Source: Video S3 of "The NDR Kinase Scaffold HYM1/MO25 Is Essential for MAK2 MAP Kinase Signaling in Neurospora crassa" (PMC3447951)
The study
The authors use genetics, biochemistry and live imaging to examine the protein HYM1/MO25 and its relation to two kinase pathways, the COT1 NDR kinase complex and the NRC1-MEK2-MAK2 MAP kinase cascade, which act in cell polarity and cell communication. GFP-tagged versions of the proteins are filmed in living cells.

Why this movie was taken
It is part of the description of where each protein sits in mature vegetative hyphae. One hypha is filmed during septum (cross-wall) formation. Left panel: MAK2-GFP (green), the MAP kinase, apparently expressed from the ccg-1 promoter; the background is presumably otherwise wild type, but the caption does not say. Middle: FM4-64 (red), a dye staining the plasma membrane and septa. Right: merge. 25 frames, one every 15 s; the printed clock runs from 0 to 6 min. Scale bar 10 µm.

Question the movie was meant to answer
Where is MAK2-GFP in the hypha while a septum forms, and does its distribution change over time relative to the membrane dye?

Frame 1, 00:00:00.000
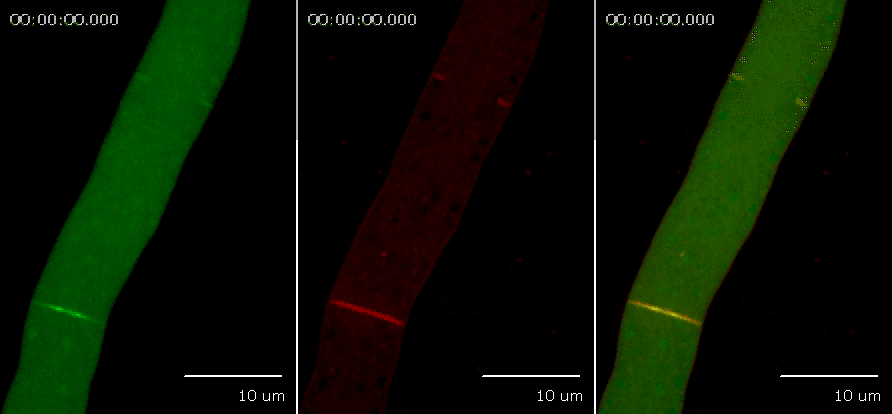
The hypha of Neurospora is a tube of shared, multinucleate cytoplasm divided by septa. In filamentous fungi generally, a contractile actomyosin ring assembles at the cortex, and the plasma membrane and new wall then grow inward behind it, usually leaving a central pore that lets cytoplasm pass between compartments. MAK2 is the last kinase of the NRC1-MEK2-MAK2 cascade, best known from communication between fusing cells. The movie asks whether it also visits the septum, and when, with FM4-64 marking the membrane.

At the start, most MAK2-GFP is spread through the cytoplasm, though ccg-1-driven expression may exceed the natural level and enlarge this pool. One septum already spans the hypha, since FM4-64 labels it from wall to wall. MAK2 is enriched there but unevenly: it is strongest over the middle, with two brighter spots, and fades toward the side walls. It therefore probably associates with the inner, most recently built part or the pore rim rather than with septal membrane in general.

About 24 µm away, two short FM4-64 patches face each other on opposite sides of the cortex, with faint MAK2-GFP at both. These are probably the cut edges of a new septal ring starting to grow inward; later frames can test this.

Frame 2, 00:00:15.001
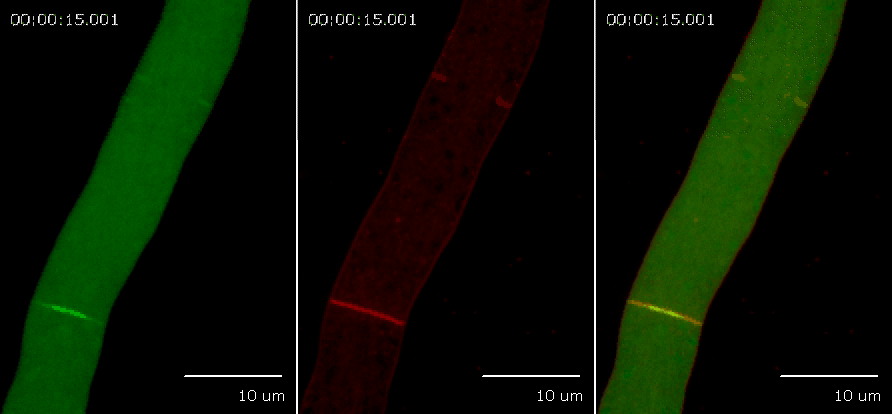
MAK2 stays concentrated over the middle of the existing septum, and its two brighter spots now read as one nearly continuous bar across a little under half of the hypha's width. FM4-64 still runs from wall to wall with no matching central peak, so this enrichment does not simply follow the amount of membrane. The bar could mean that more MAK2 is binding around the pore or that a MAK2 ring there is narrowing. However, the enriched zone has not clearly shortened, and a small focus shift through a ring could also fill the gap. One 15 s step cannot separate these.

At the younger site, the paired FM4-64 patches look at most slightly longer toward the hyphal centre. That fits a septum beginning to grow inward, but the change is close to frame-to-frame variation. MAK2 remains barely above the cytoplasmic pool there, so any strong recruitment has not yet happened.

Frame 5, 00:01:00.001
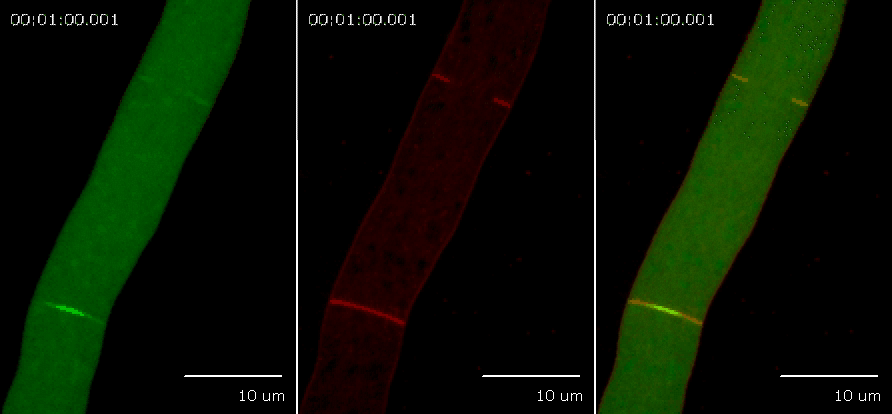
The younger septum is now growing inward. Its paired FM4-64 patches have become thin, sharp plates, each about 0.3 µm longer than 45 s ago, and the opening between them has narrowed from roughly 5.4 to 4.9 µm. The lengthening on both sides supports the earlier guess that these are the cut edges of a closing ring, probably built as vesicles deliver membrane and wall material behind the actomyosin ring. MAK2 forms a faint line along both edges, its peaks moving inward with them, but stays far weaker than at the older septum.

The older septum is changing too. Its MAK2 bar has shortened from about 3.7 to 3.0 µm and grown brighter at its middle, while the total MAK2 signal along the septum has hardly risen. This favours a ring that is still shrinking, which packs the same kinase into a smaller zone, over recruitment of much more of it. FM4-64 already spans this septum, so the ring may go on closing after the membrane looks complete in this section. The septum has also begun to bow slightly toward the younger site, perhaps because pressure differs between the compartments, though tilting could contribute.

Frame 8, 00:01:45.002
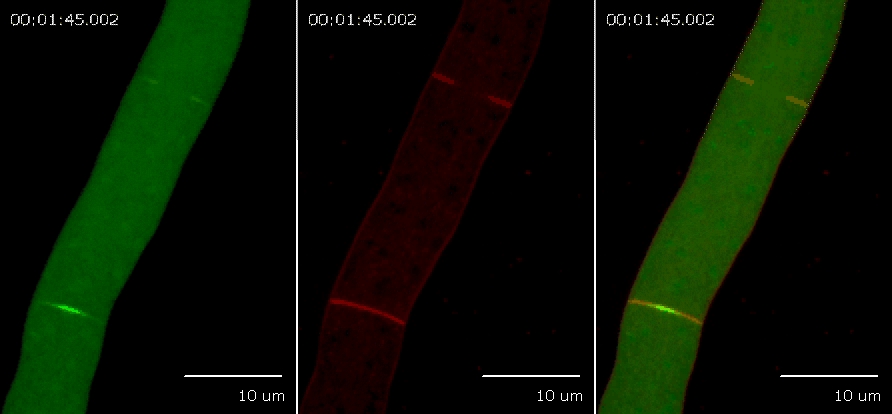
The younger septum keeps closing: both FM4-64 plates have lengthened toward the hyphal centre, and the opening has narrowed by roughly 1 µm in 45 s. Growth from both sides across successive frames fits steady constriction of one ring, with new membrane added behind it.

MAK2 sits mainly on the inner half of each plate, peaking about half a micrometre behind the growing edge, while the part next to the side wall has little signal. The kinase therefore seems to travel with the advancing rim rather than stay on membrane already laid down, which strengthens the earlier inner-edge guess. In Neurospora the actomyosin ring also stays with the advancing septal edge (PMC4011870), so MAK2 could be bound to it or to the membrane just behind it; these markers cannot separate the two.

At the older septum, FM4-64 still runs evenly from wall to wall, but the MAK2 zone has continued to shorten, from about 3.0 to 2.4 µm, and is brighter at its centre with no gain in total signal. That continued narrowing is what a late ring closing around a future pore would produce. The septum's bow toward the younger site persists.

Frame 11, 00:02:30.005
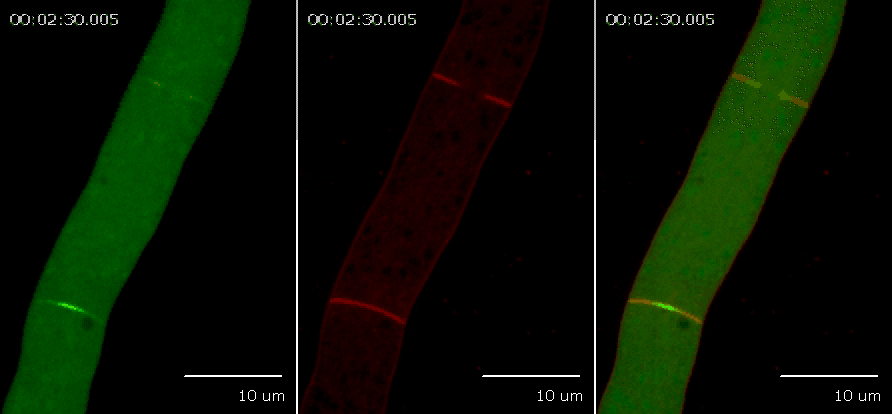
The younger septum keeps constricting: its FM4-64 plates have lengthened from both sides, narrowing the opening by nearly another 1 µm in 45 s, to about 3 µm. That is what continued closure of a single ring, with membrane added behind it, would produce.

MAK2 now forms small spots on each plate, further in than before and still a few tenths of a micrometre behind the edge, while the older membrane beside the side wall stays nearly unlabelled. This supports MAK2 moving with the rim. Its signal looked fainter on the way, but it is so close to the cytoplasmic level, and the movie's intensity steps are so coarse there, that neither loss nor accumulation can be claimed.

At the older septum the central MAK2 bar reached about 2 µm at 2:00 and then measured about 2.7 µm, so it fluctuates around a length well short of its original 3.5 µm; the earlier narrowing is not undone. The septum's bow has deepened to nearly 0.5 µm toward the younger site. A round body about 1.2 µm across that excludes MAK2-GFP appeared beside the bar at 2:15 and moved about 1 µm toward one side wall by 2:30. It is probably a vacuole or another organelle, with no evident link to septation.

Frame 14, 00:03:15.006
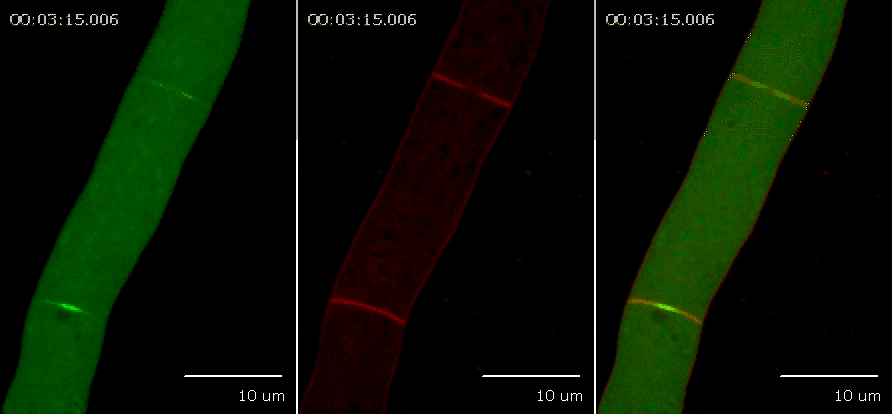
The younger septum is approaching closure: its bright FM4-64 plates have lengthened again, leaving a dim central stretch of just under 2 µm, and for at least the last 15 s weak dye has bridged that stretch. The membrane may now reach the middle as a thinner sheet, or the ring may be small enough that its rim above and below the focal plane contributes. Either way, the side view cannot show whether a pore remains open.

MAK2 has become a thin, nearly continuous line about 4 µm long that reaches across the centre, with its brightest parts about 3 µm apart. This repeats the older septum's earlier change from two spots to a bar, supporting the idea that the kinase converges inward with the closing rim. It remains much dimmer than there.

At the older septum the MAK2 bar has settled at about 2 µm, its shortest so far, with no gain in total signal, so concentration here again looks like narrowing rather than added kinase. The first MAK2-excluding body went on toward its side wall and faded from the section. A second, about 1.3 µm wide, was already present at 2:45 on the other side of the bar and now lies beside its middle; it may be another vacuole carried there by cytoplasmic flow.

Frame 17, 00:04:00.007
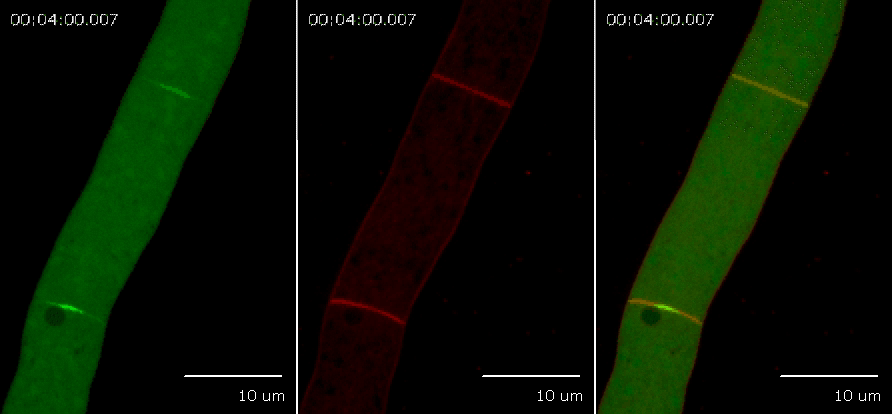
The younger septum has now closed as far as this optical section can show: FM4-64 filled most of the dim centre within 15 s, left a slight central notch, and then became an even line from wall to wall. This last step outpaced the earlier inward growth of roughly 1 µm per 45 s, probably partly because a small ring fits within the focal depth. A pore too small to resolve could remain.

As the membrane becomes continuous, MAK2 changes from a line about 4 µm long into a brighter central bar of about 3.3 µm, leaving the outer septum nearly unlabelled. FM4-64 has no central peak, so this is local enrichment, as predicted from the older septum. Over the last 30 s the bar shortened and brightened while its total signal stayed roughly level, which suggests the kinase is concentrating as its ring shrinks, though some added binding cannot be excluded. The bar is still dimmer than the older one.

The older septum keeps its bar of about 2 µm, so MAK2 does not leave promptly after closure. The body beside it, probably a vacuole, has grown to about 2 µm and lies closer to one side wall, through enlargement, fusion or movement into focus.

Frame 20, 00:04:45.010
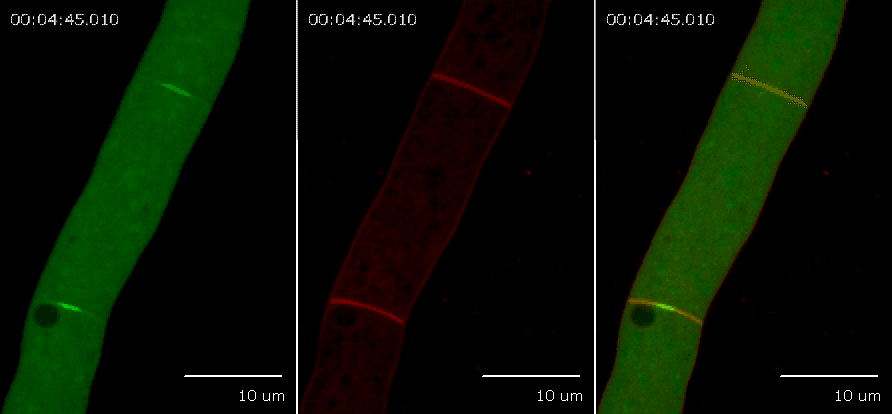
The younger septum has moved from building membrane to holding it. FM4-64 spans it evenly from wall to wall in every frame, with no notch reopening, so inward membrane growth is essentially finished at this resolution. The plate, straight when it closed, is starting to bow by about 0.2 µm in the same direction as the older septum. The older one also bowed once its membrane spanned the hypha, so bending may be a normal sequel to closure, possibly from a pressure difference.

MAK2 remains a central bar, now about 3 µm long, so the kinase outlasts visible closure by at least 45 s. It looked like a thin line at 4:30 and then recovered. FM4-64 here and MAK2 at the older septum both stayed steady in that frame, so a small local focus shift or the movie's coarse intensity steps are likelier than release and rebinding. The bar is somewhat brighter than at 4:00, but that gain is too small to establish further accumulation.

The older septum keeps its brighter bar. The probable vacuole beside it has grown to about 2.5 µm and shifted progressively toward the side wall, away from the centre where a pore would lie, while MAK2 there persists. The body therefore does not appear to be plugging the septum.

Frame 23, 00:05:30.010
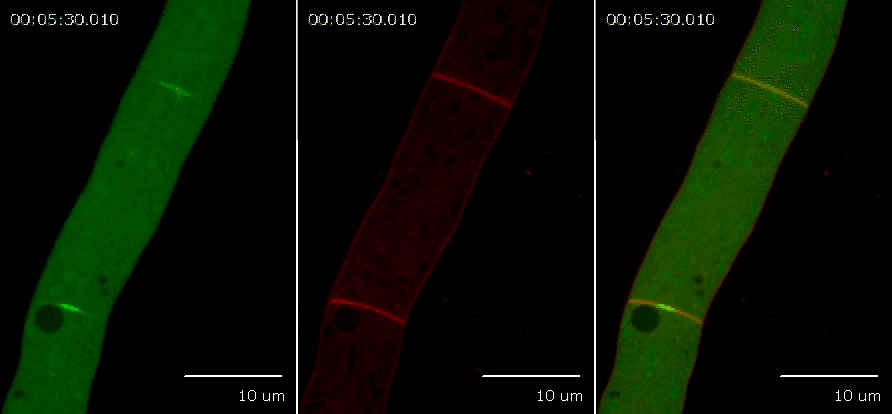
The younger septum remains in its holding state. FM4-64 spans it as a steady line, so no further membrane growth is detectable, and its slight bow of about 0.2 µm has not clearly changed. MAK2 still marks its middle, now for about 90 s after visible closure. At 5:15 its bar again looked weak and then returned within 15 s, while the membrane signal and the older septum's MAK2 held steady. As before, a focus shift or coarse display steps could cause this, so neither release nor build-up can be claimed. A tiny MAK2 speck touches the bar in this frame only, on the side facing the older septum. Similar brief specks occur elsewhere in the cytoplasm, so it need not belong to the septum.

The older septum keeps its brighter central bar, still about 2 µm long, so retention there also continues. The probable vacuole beside it has enlarged gradually to about 3 µm, through fusion, swelling or a shift in focal depth. It is no longer moving toward the side wall, and its edge now nears the MAK2 bar, so the earlier argument against plugging is less secure, though it does not cover the centre.

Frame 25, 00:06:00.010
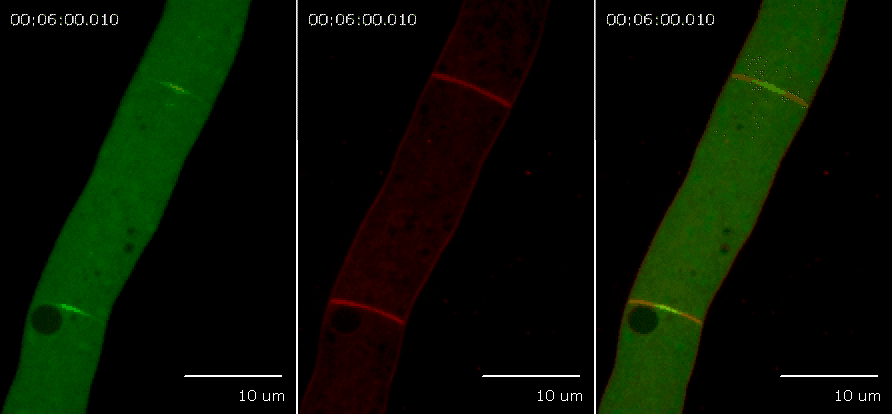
The younger septum ends the movie with its membrane complete in this section and still holding MAK2. FM4-64 remains an even line from wall to wall, and MAK2 still marks its middle two minutes after visible closure. The bar is now about 2.6 µm long, down from about 3.3 µm at 4:00, so the labelled zone has gone on tightening after the membrane looked complete, as it did at the older septum. The plate's bow has also deepened, to about 0.3 µm in the older septum's direction. The MAK2 speck beside the bar vanished within 15 s; the faint spots now seen well off the plane resemble those scattered through the cytoplasm and say nothing about a pore.

The older septum has kept MAK2 at its centre for all six minutes, brighter than the younger one. The probable vacuole there has edged slightly back toward the side wall.

Between the septa, two small MAK2-excluding bodies, if the same pair throughout, moved about 5 µm toward the younger septum in 30 s. That would show transport or flow within the compartment but not an open pore; several such bodies appear at 5:45, so the match is uncertain.

Overall, MAK2 follows the closing rim, narrows with it, and then stays at the centre. Its location alone shows neither kinase activity nor a requirement for septation.

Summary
Neurospora divides its shared cytoplasm by growing septa inward from the cortex, behind a contractile actomyosin ring that stays with the advancing edge (PMC4011870). The movie shows two septa at different stages. The younger begins as paired FM4-64 patches at 0:00 with nearly 6 µm between them. They lengthen from both sides at a combined rate of roughly 1 µm per 45 s, leave a dim central stretch of just under 2 µm at 3:15, and form an even line by 4:00. MAK2 is barely above the cytoplasmic pool on these edges, but its peaks move inward with them, about half a micrometre behind. It reaches across the centre at 3:15 and forms a central bar that shortens from about 3.3 µm at 4:00 to 2.6 µm at 6:00. At the older septum FM4-64 is complete throughout, yet its MAK2 changes from two spots to one bar and narrows from about 3.5 to 2 µm in the first two minutes, with little change in total signal, then stays. The kinase therefore probably sits on a ring that goes on closing after the membrane looks complete, and remains where a pore would lie. Actin, the pore and kinase activity were not visible.

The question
MAK2-GFP is mostly cytoplasmic, with a local pool at both septa, and its distribution does change relative to the membrane dye. During closure the kinase shifts inward with the advancing edges (0:00 to 3:15), leaving the older membrane nearly unlabelled. It then concentrates centrally while FM4-64 is even from wall to wall, mainly by narrowing. Companion movies of the other pathway proteins are described by the authors as constricting rings that accumulate around the septal pore. The HYM1-GFP movie shows the same change from two spots to a narrowing bar at nearly constant total signal. In other work on this pathway, the scaffold HAM-5 and MAK2 are co-recruited to septa (PMC4239118). The movie answers the question clearly for where and when, but only partly for mechanism. The early signal is weak, displayed intensities are coarse, focus may vary, and one optical plane cannot separate ring, membrane and pore rim. Only one septum is seen closing its membrane, there is no free-GFP control, and expression may exceed the natural level.

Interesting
1. Both septa bow the same way after their membranes span the hypha: the older from about 0.1 to 0.45 µm by 2:00, the younger from straight at closure to about 0.3 µm at 6:00. The NRC1-GFP septum also bends after closing. Septa may begin to hold a pressure difference once nearly closed. Fairly sure of the bending, unsure of the cause. Test: image in 3D while changing osmolarity or cutting one compartment.

2. MAK2 is about twice as strong in total at the older septum, even when the two bars have similar length. Total signal there does not build up over six minutes, so slow binding after closure is a poor explanation; the septa may differ in MAK2 content, age or focus. Sure of the difference, unsure of the cause. Test: follow many septa with natively expressed MAK2-GFP, with FRAP for exchange, an actomyosin or pore marker, and free GFP as control.

3. A MAK2-excluding body beside the older septum enlarges from about 1.3 to 3 µm between 2:45 and 6:00. It is not the one seen there at 2:15 to 2:30, which left toward the opposite side wall. It may be a vacuole fusing or swelling, perhaps as the compartment becomes isolated. Fairly sure of the enlargement in this section, though focus could contribute; a link to septation is a guess. Test: use a vacuolar marker in z-stacks and a septation mutant.

